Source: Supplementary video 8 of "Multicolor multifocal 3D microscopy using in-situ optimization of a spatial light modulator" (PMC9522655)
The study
The authors build a microscope that records nine focal planes in one camera image, using a spatial light modulator as the grating, and switch its pattern to image several emission colours in turn.

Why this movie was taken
It is a proof-of-principle on a live mixed sample. E. coli MG1655 carrying a GFP plasmid (pWR20) were mixed with detached HepG2 human liver cancer cells stained with SYTO 62, a red nucleic acid dye, and placed on a coverslip. This is a computed 3D rendering, not raw images. Red: liver-cell surfaces, from deconvolved, interpolated and thresholded 671 nm images. Blue: bacteria, drawn as cylinders of fixed 500 nm diameter between end points marked by hand in each frame, so their thickness is not measured. Single panel; axes in µm (X and Y 0 to 25, Z about -5 to 5). Printed clock 0.48 to 23.52 s, 49 frames, about 0.48 s apart.

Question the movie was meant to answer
How are the bacteria and liver cells arranged in 3D, and do their positions or orientations change over time?

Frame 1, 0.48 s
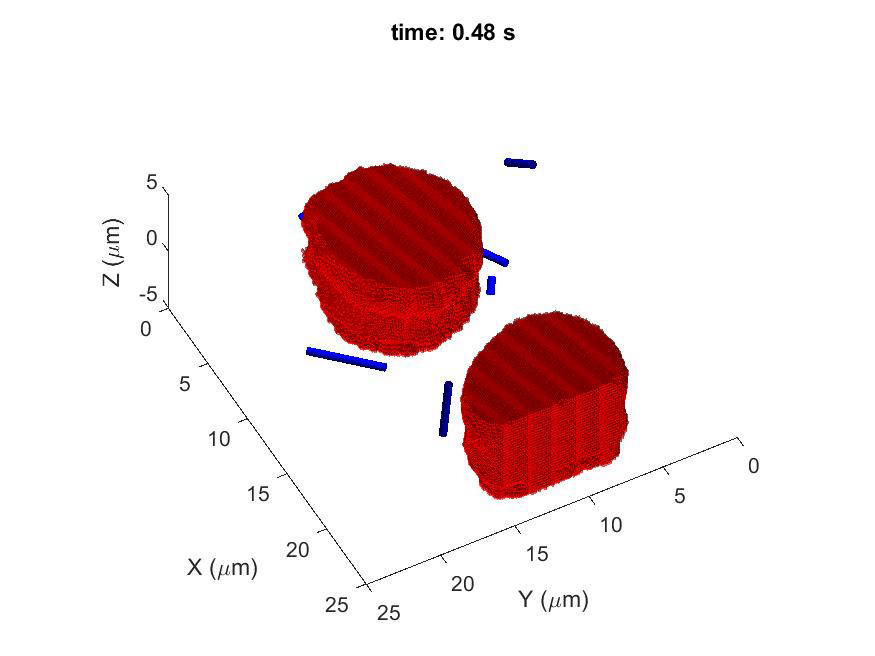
Two human liver cancer cells (HepG2) share a drop of medium with at least six *E. coli*, and the movie asks whether the bacteria swim, drift or stay put around them. Detached HepG2 cells generally round up as they lose substrate adhesion and cortical actomyosin tension dominates. That fits the rounded outlines here, one about 10 µm across. SYTO 62 binds DNA and RNA, so each surface outlines nucleic acid-rich cell body rather than plasma membrane. The flat tops, and the straight face of the second cell, are probably limits of the imaged volume.

MG1655 is normally motile: rotating flagella drive runs of roughly 20 µm/s, broken by reorienting tumbles. A free swimmer could cross this field in about a second, whereas an attached cell would stay or pivot and an unpowered one would jiggle by Brownian motion.

At 0.48 s the bacteria lie around the liver cells at varied orientations, some beside them and one well apart. One is nearly 5 µm long if lying flat, perhaps elongated before division; the shortest may be tilted along the line of sight. Two are partly hidden behind the complete liver cell, so contact cannot be judged from this view. A single frame also cannot show motility.

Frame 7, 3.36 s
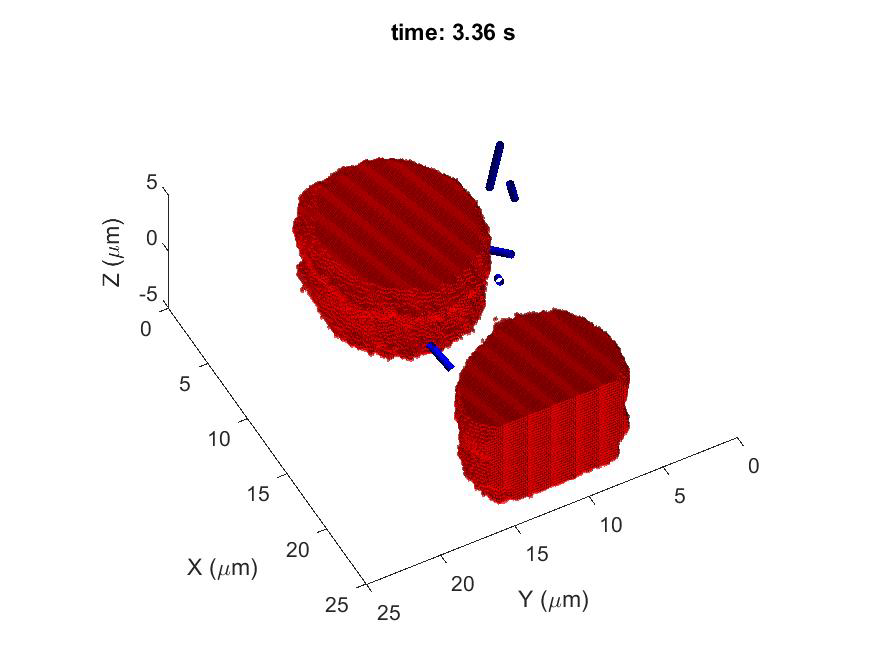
The bacteria split into two behaviours: some travel, while at least two keep their positions beside the complete liver cell. One projects from its flank and wobbles through changing angles; its shorter neighbour tips until seen almost end-on. Staying put while reorienting suggests tethering, perhaps by fimbriae, with Brownian or flagellar torque turning them, though neither contact nor adhesin is visible.

Another bacterium stays beside the second liver cell for about 2 s while turning from steep to oblique. Between 2.4 and 2.88 s it moves at least 2 µm into the gap between the liver cells, at over 4 µm/s, then stops. A short swim or a swing about one end could explain such a single step better than slow drift. The long bacterium is drawn in front of the complete cell's lower outline, not behind it, and is cut progressively shorter until it vanishes at 3.36 s. It probably slipped out of the drawn volume, since companion fluorescence of this sample still shows a long, defocused bacterium in the gap. The overlap is not evidence of invasion.

Farther out, bacteria come and go within 0.5–1.5 s and reorient sharply, consistent with swimming, but uncertain identities prevent confident tracking. The liver cells stay in place.

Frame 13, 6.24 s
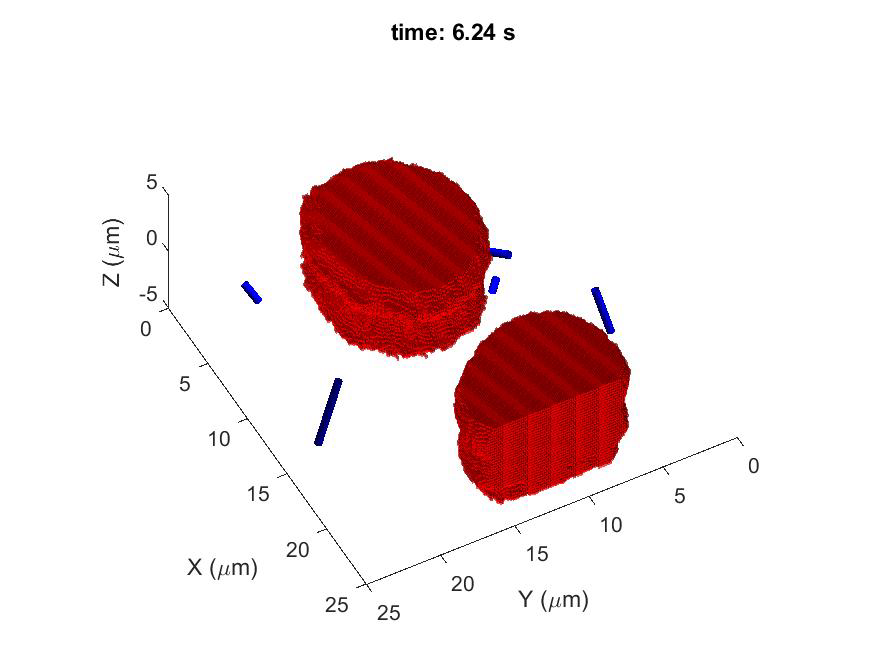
The two behaviours persist. The pair beside the complete liver cell keeps its place while still wobbling, which strengthens the tethering reading. The bacterium in the gap also holds position, within about 0.3 µm, until 5.76 s, then is not drawn at 6.24 s. After nearly 3 s in one place, slipping out of view or being missed in the hand marking is at least as likely as detaching and swimming off.

Other bacteria now move at swimming speeds. One emerges from behind the complete cell at 4.8 s, covers roughly 5 µm by the next time point, then turns and moves away; another appears at 5.76 s and may be the one beside the second cell at 6.24 s.

A long rod, probably the one lost earlier, reappears at 3.84 s and swings about 40° between 4.8 and 5.76 s, fast for Brownian rotation at that length, so flagellar torque or flow probably contributes. Its apparent stretch to about 9 µm cannot be growth; tilt, motion blur or merged neighbours could explain it. The rod remaining at 6.24 s is probably this one, since it lies in nearly the same place.

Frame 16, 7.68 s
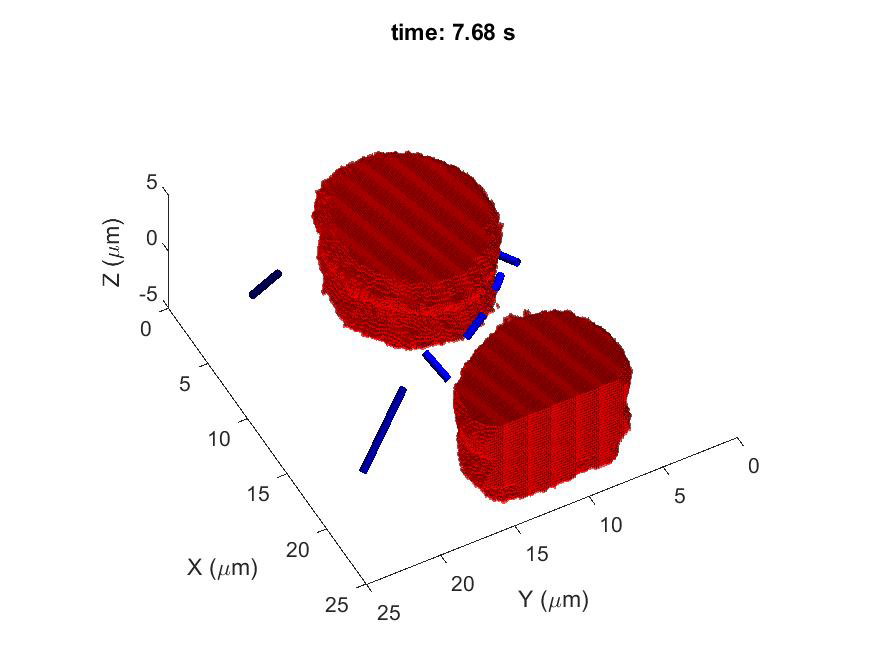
The bacteria again combine lingering with brief visits, and the gap between the liver cells holds several of them. By 6.72 s one rod lies where the gap bacterium was drawn before, and it keeps nearly the same place and angle through 7.68 s. It is probably the same cell, held or strongly slowed. Others appear beside it for a single time point, as expected of swimmers, while the outer bacteria change too fast to track.

The long rod moves only about 1 µm by 6.72 s, then shifts roughly 2 µm per time point, about 4 µm/s, by hindered swimming, flow or swinging about its inner end. Its longer projection is again too fast for growth.

The complete liver cell, still until now, shifts about 1 µm between 7.2 and 7.68 s while its neighbour stays, perhaps because it is loosely attached. The flank pair follows only partly, so tethering to this liver cell is less certain; the coverslip is another possible anchor.

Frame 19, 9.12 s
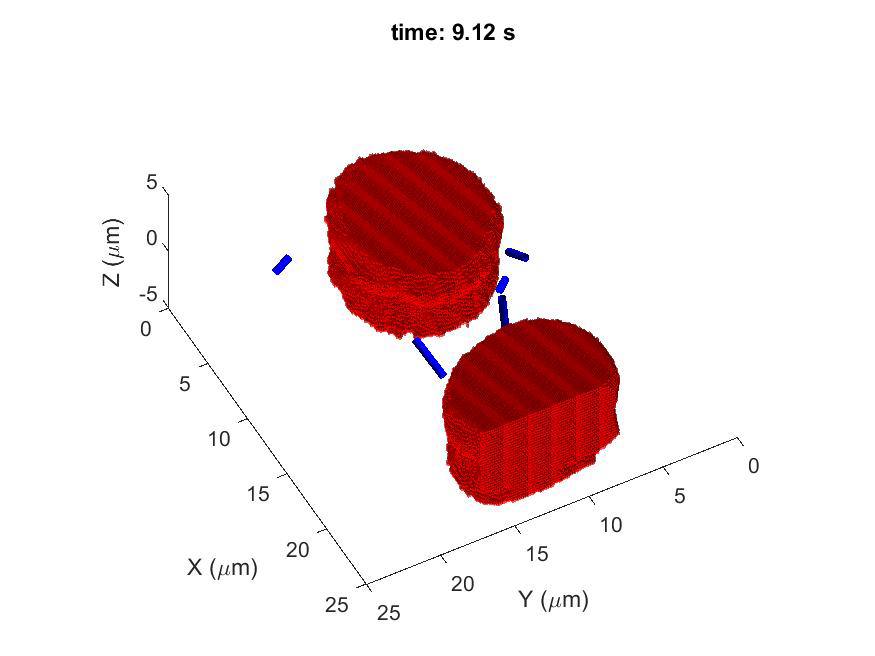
The bacteria near the liver cells mostly stay put, while those farther out still come and go within a time point or two. The gap rod drifts less than 1 µm over 1.44 s, so it is held or strongly hindered. The flank rod also keeps its place while the complete cell's adjacent outline retreats about 0.7 µm and returns. That outline narrows at the same time, so its retreat may be a threshold effect and does not show where the rod is anchored.

At 8.64 s an upright rod about 5 µm tall is drawn where the short flank neighbour lay. Companion fluorescence of the same sample shows both flank bacteria still lying obliquely in place then, so another bacterium or mismatched end points explain it better than pivoting. Axial blur may also lengthen steep bacteria. The long rod moves roughly 2 µm, then leaves view by 8.64 s.

The second liver cell now creeps by about 1 µm, opposite to the complete cell's slide. Weak adhesion and local flow could explain this, so neither liver cell looks firmly anchored.

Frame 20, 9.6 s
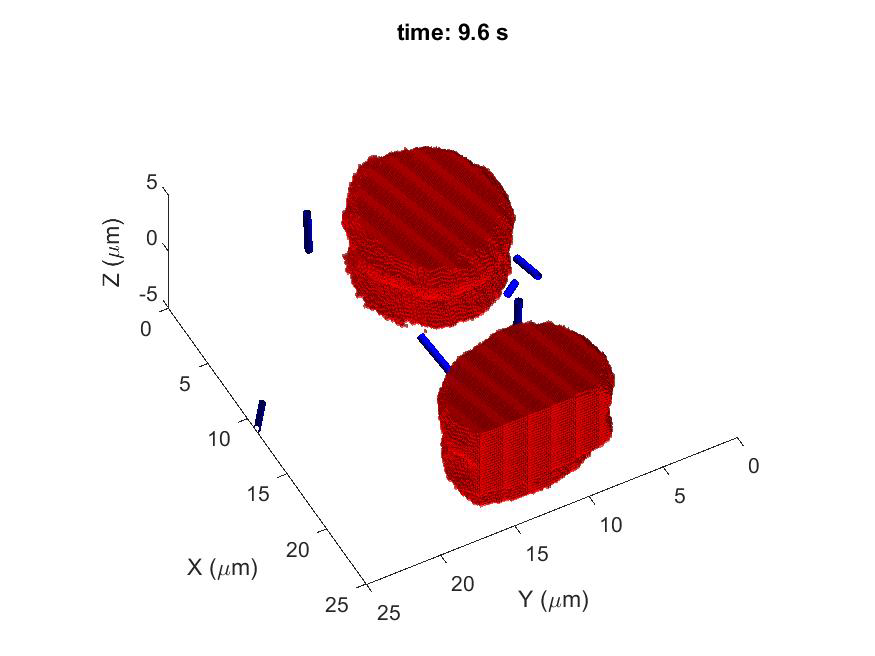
The bacteria beside the complete liver cell move with it, which suggests they are coupled to it. That cell shifts almost 1 µm, and the flank rod, its short neighbour and the steep rod just below all shift roughly 0.5–1 µm in much the same direction. Adhesion to this liver cell, being pushed by it, or being carried in the same local flow all fit better than a coverslip anchor. The flank rod also swings about 20° in projection, so any tether leaves it free to pivot.

The second liver cell slips slightly the opposite way and the gap rod moves only about 0.4 µm, so uniform drift of the whole sample cannot explain the pattern. Local flow around weakly attached cells might.

Farther out, a short oblique rod is replaced by a steep one about 3 µm away, and another appears at the periphery. If the first two are one cell, it moved at about 6 µm/s while reorienting, consistent with swimming, but its identity is uncertain.

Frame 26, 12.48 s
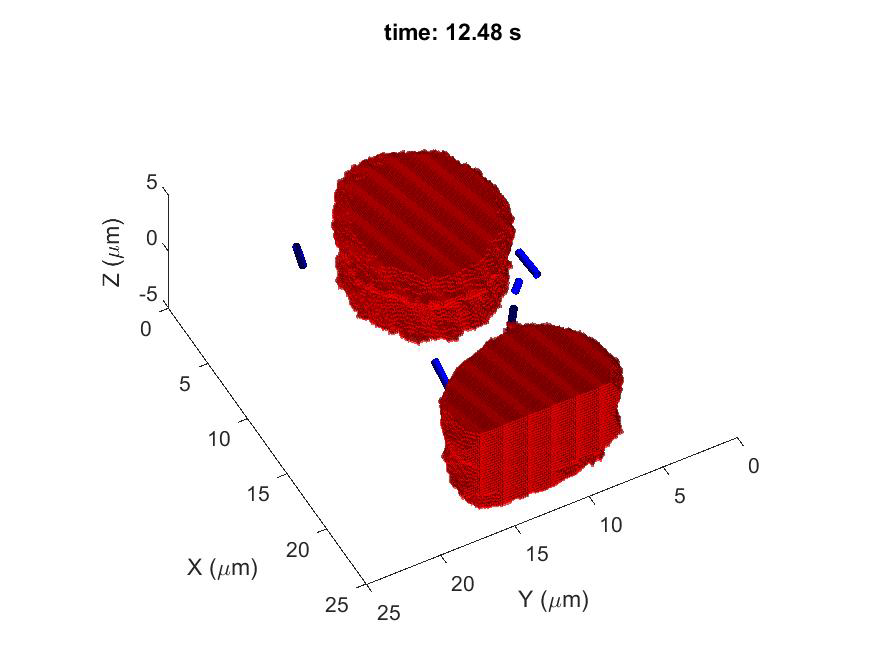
The bacteria beside the complete liver cell stay confined and travel with it. That cell slides a further 0.4 µm by 10.56 s, then reverses by about 1 µm by 12 s, while the second barely moves. The short flank neighbour and the outer steep rod shift out and back with it, which strengthens local coupling by adhesion or flow.

The gap rod keeps its place until 10.56 s and is not drawn at 11.04 s. From 11.52 s a rod tip shows at the second liver cell's edge and then turns steeper. Companion fluorescence of the same sample shows one rod with its end against that edge throughout, including 11.04 s. The hold therefore probably continues, with the rod partly hidden behind that cell.

The flank rod swings repeatedly in projection yet ends almost where it began, as expected of a pivoting tether. Its short neighbour is not drawn separately at 10.56 s, when an extra rod appears just below and another farther out, but the companion shows it still in place.

The outer steep rod lingers and appears shorter, probably by tilting or partly leaving the imaged depth. The complete cell's outline also broadens by about 0.5 µm, which threshold variation could explain; growth is far too slow.

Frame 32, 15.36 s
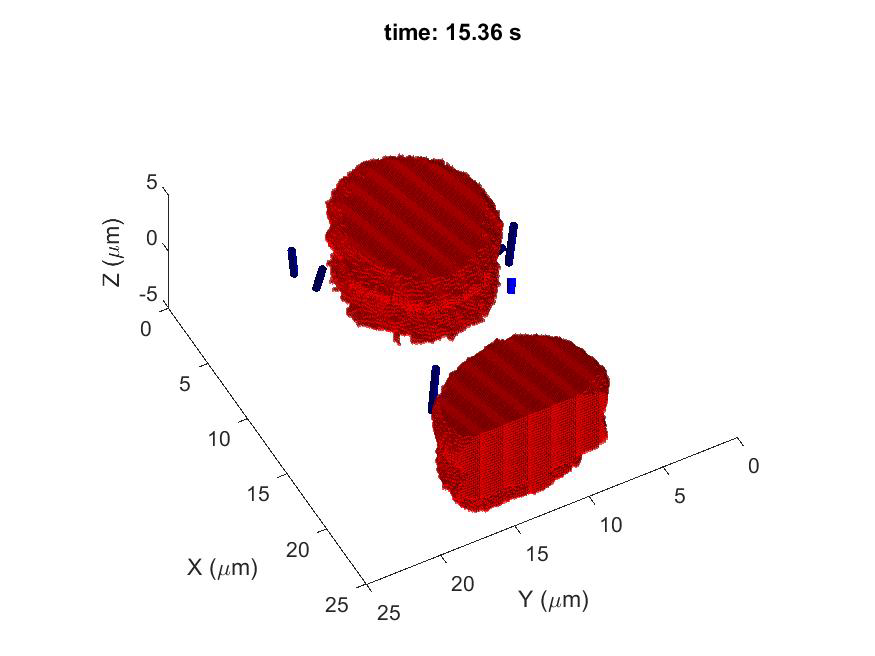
The bacteria beside the liver cells mostly turn in place. Two neighbours at the complete cell's outer side, one a newcomer by 12.96 s, stay there to 15.36 s, while the inner one swings tens of degrees toward horizontal and back. For rods about 2 µm long, Brownian rotation alone can do this, so flagella or tethers are not needed. Over 15 s, though, free diffusion should carry a cell several µm, so the short flank neighbour's persistence still favours some attachment or trapping.

Between 13.92 and 14.4 s the oblique flank rod gives way to a steep one centred about 1 µm away. Companion fluorescence of the same sample shows a rod there shortening to a compact spot in the same place, so it probably pivoted upright rather than being replaced.

The rod at the second liver cell's edge turns almost upright but remains, while the one behind that cell disappears after 14.4 s. Isolated visitors last one time point, consistent with swimming. Both liver cells slide the same way, the complete one by about 0.5 µm, retracing its earlier path, and the second by about 0.8 µm. Shared slow flow or stage drift could produce this.

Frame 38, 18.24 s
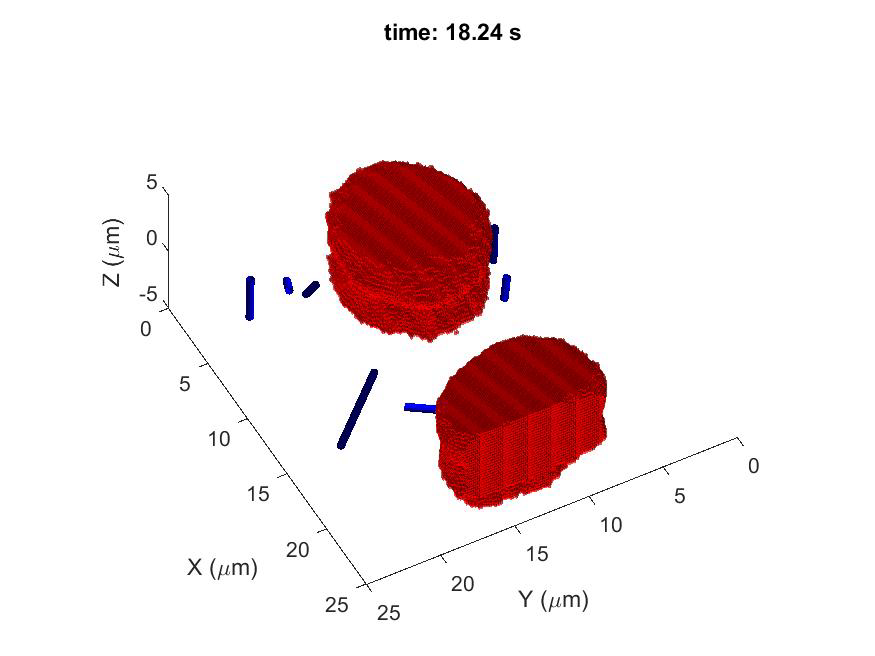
The bacteria around the complete liver cell stay confined while turning, whereas those in the gap are more mobile. If the steep rod at the second liver cell's edge is the one near the complete cell by 15.84 s, it crossed about 3 µm in 0.48 s, consistent with hindered swimming or flow. An oblique rod at the same edge makes that identity uncertain. The gap rod shifts about 2 µm more, then nearly stalls until 17.76 s, so it was probably slowed or trapped. Its sudden lengthening at 18.24 s again suggests tilt, blur or a different cell, not growth.

Beside the complete cell, the inner outer-side bacterium stays put; its neighbour tips nearly end-on, with only a possible absence at 16.8 s, as rotational diffusion or a pivoting tether would allow. The flank rod is not drawn at 17.28 s, but companion fluorescence of the same sample shows a defocused bacterium there, so it probably stayed while tilting out of focus. The lower rod persists despite changes in projected length.

The complete liver cell's outline narrows by roughly 0.7 µm. SYTO 62 brightness in the companion recording has fallen by about 40% since the start, which favours bleaching under a threshold over a real volume change.

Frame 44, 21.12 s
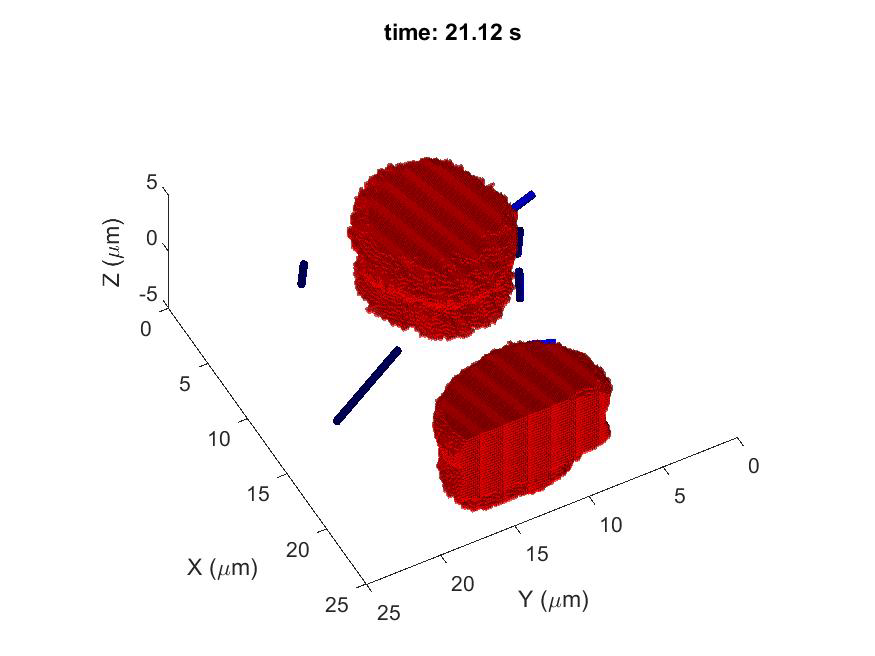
The bacteria in the gap stay confined while the complete liver cell moves. A straight rod roughly 10 µm long is drawn at 18.72 s and gone at the next time point. It runs from the place of the short outer bacterium to the gap bacterium, while the short outer bacterium itself is not drawn. Companion fluorescence of the same sample shows two separate bacteria there with no signal between, so the rod probably joins end points of different cells and is not evidence of fast swimming.

The gap bacterium drifts about 2 µm overall and turns slowly. It stays roughly 5–7 µm long throughout, which favours an elongated or still-joined dividing cell, although another rod lies close against it in the companion recording and could add to its drawn length. Another lies almost flat along the second liver cell's far edge, probably held or trapped.

By 21.12 s the complete liver cell has jumped about 1 µm away from the outer bacteria. A newcomer beside its upper flank moves with it while pivoting, but the lower flank rod follows only partly, the gap bacterium shifts the other way and the second liver cell barely moves. Local coupling, by adhesion or flow, therefore varies among the bacteria.

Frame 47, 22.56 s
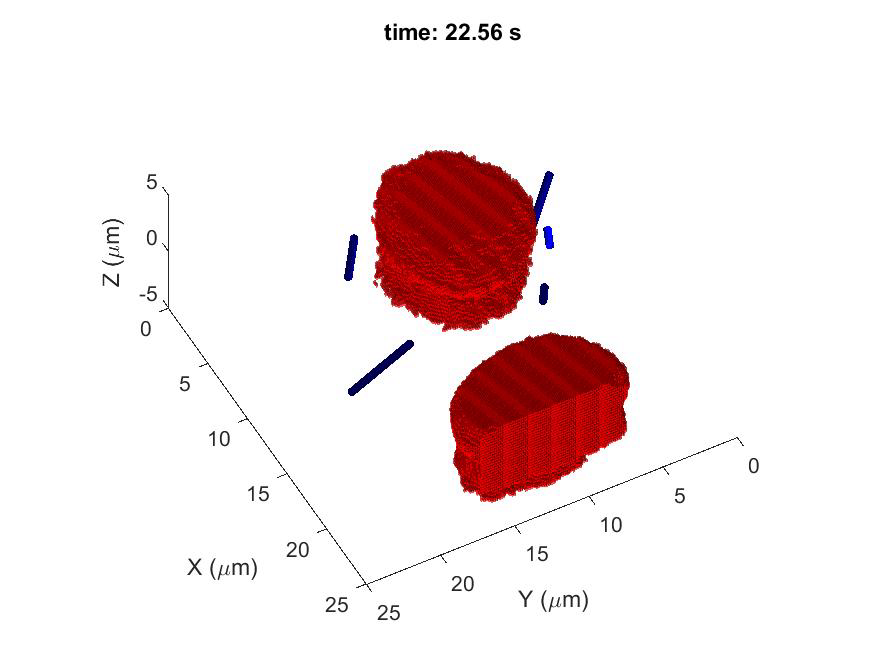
The whole sample now drifts largely together, so shared flow or stage movement explains this displacement better than cell locomotion. Over 1.44 s both liver cells shift roughly 1 µm in the same direction. In the last step the gap bacterium between them moves about 1 µm the same way. Within this interval, then, moving with a liver cell is weak evidence for adhesion, because bystanders do it too; the earlier slides, which the gap bacterium did not share, are more informative.

On top of this drift, bacteria keep turning. The gap rod stays steady until 22.08 s, then swings about 10° and looks shorter, probably by tilting; its persistence still fits an elongated or dividing cell. Beside the complete cell's flank, two rods cross in projection at 22.08 s, then one long and one short rod appear. Companion fluorescence of the same sample shows three bacteria lined along this flank, so changing tilt is likelier than turnover.

On the opposite side a second short bacterium appears by 21.6 s. By 22.56 s one longer rod replaces the pair, perhaps through departure, reorientation or closely aligned neighbours, but not growth. The flat rod behind the second cell is not drawn from 21.6 s, but the companion still shows it there, so it is probably hidden rather than gone.

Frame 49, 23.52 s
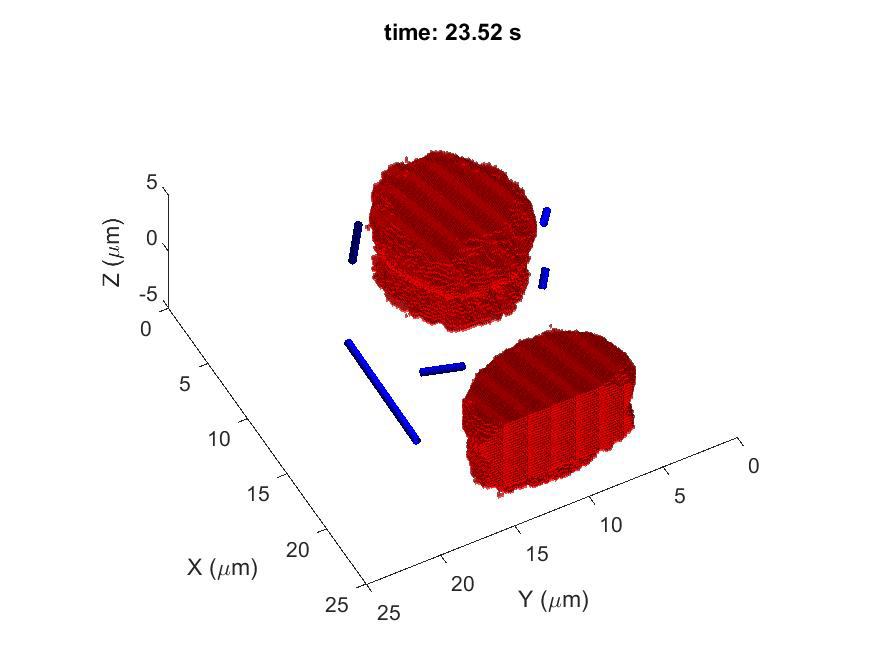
The complete liver cell ends the movie about 3.6 µm from where it started, while the second ends within about 0.5 µm. The shared drift of my last note breaks up: the complete liver cell shifts about 0.5 µm and returns, while the second continues by about 0.7 µm. Bacteria on the complete cell's flank follow it out and back along this drift. They are also drawn roughly 1 µm higher without it, but companion fluorescence of the same sample shows little sideways shift, so tilt, depth change or marking error is likelier than flow.

The long gap bacterium is not drawn at 23.04 s, yet it has not left. The companion recording shows it tipping from steep to nearly flat across the gap, and the rod about 9 µm long at 23.52 s is most likely this cell seen side-on. It is therefore an elongated or still-joined cell rather than a motion-smeared swimmer, and its short projections earlier came largely from tilt. Flow or flagellar torque could have tipped it this quickly.

A shorter rod beside the second liver cell is followed by a similar one about 3–4 µm away. If they are one cell, it moved mostly sideways in projection, suggesting flow or depth movement more than a straight run; replacement is equally possible.

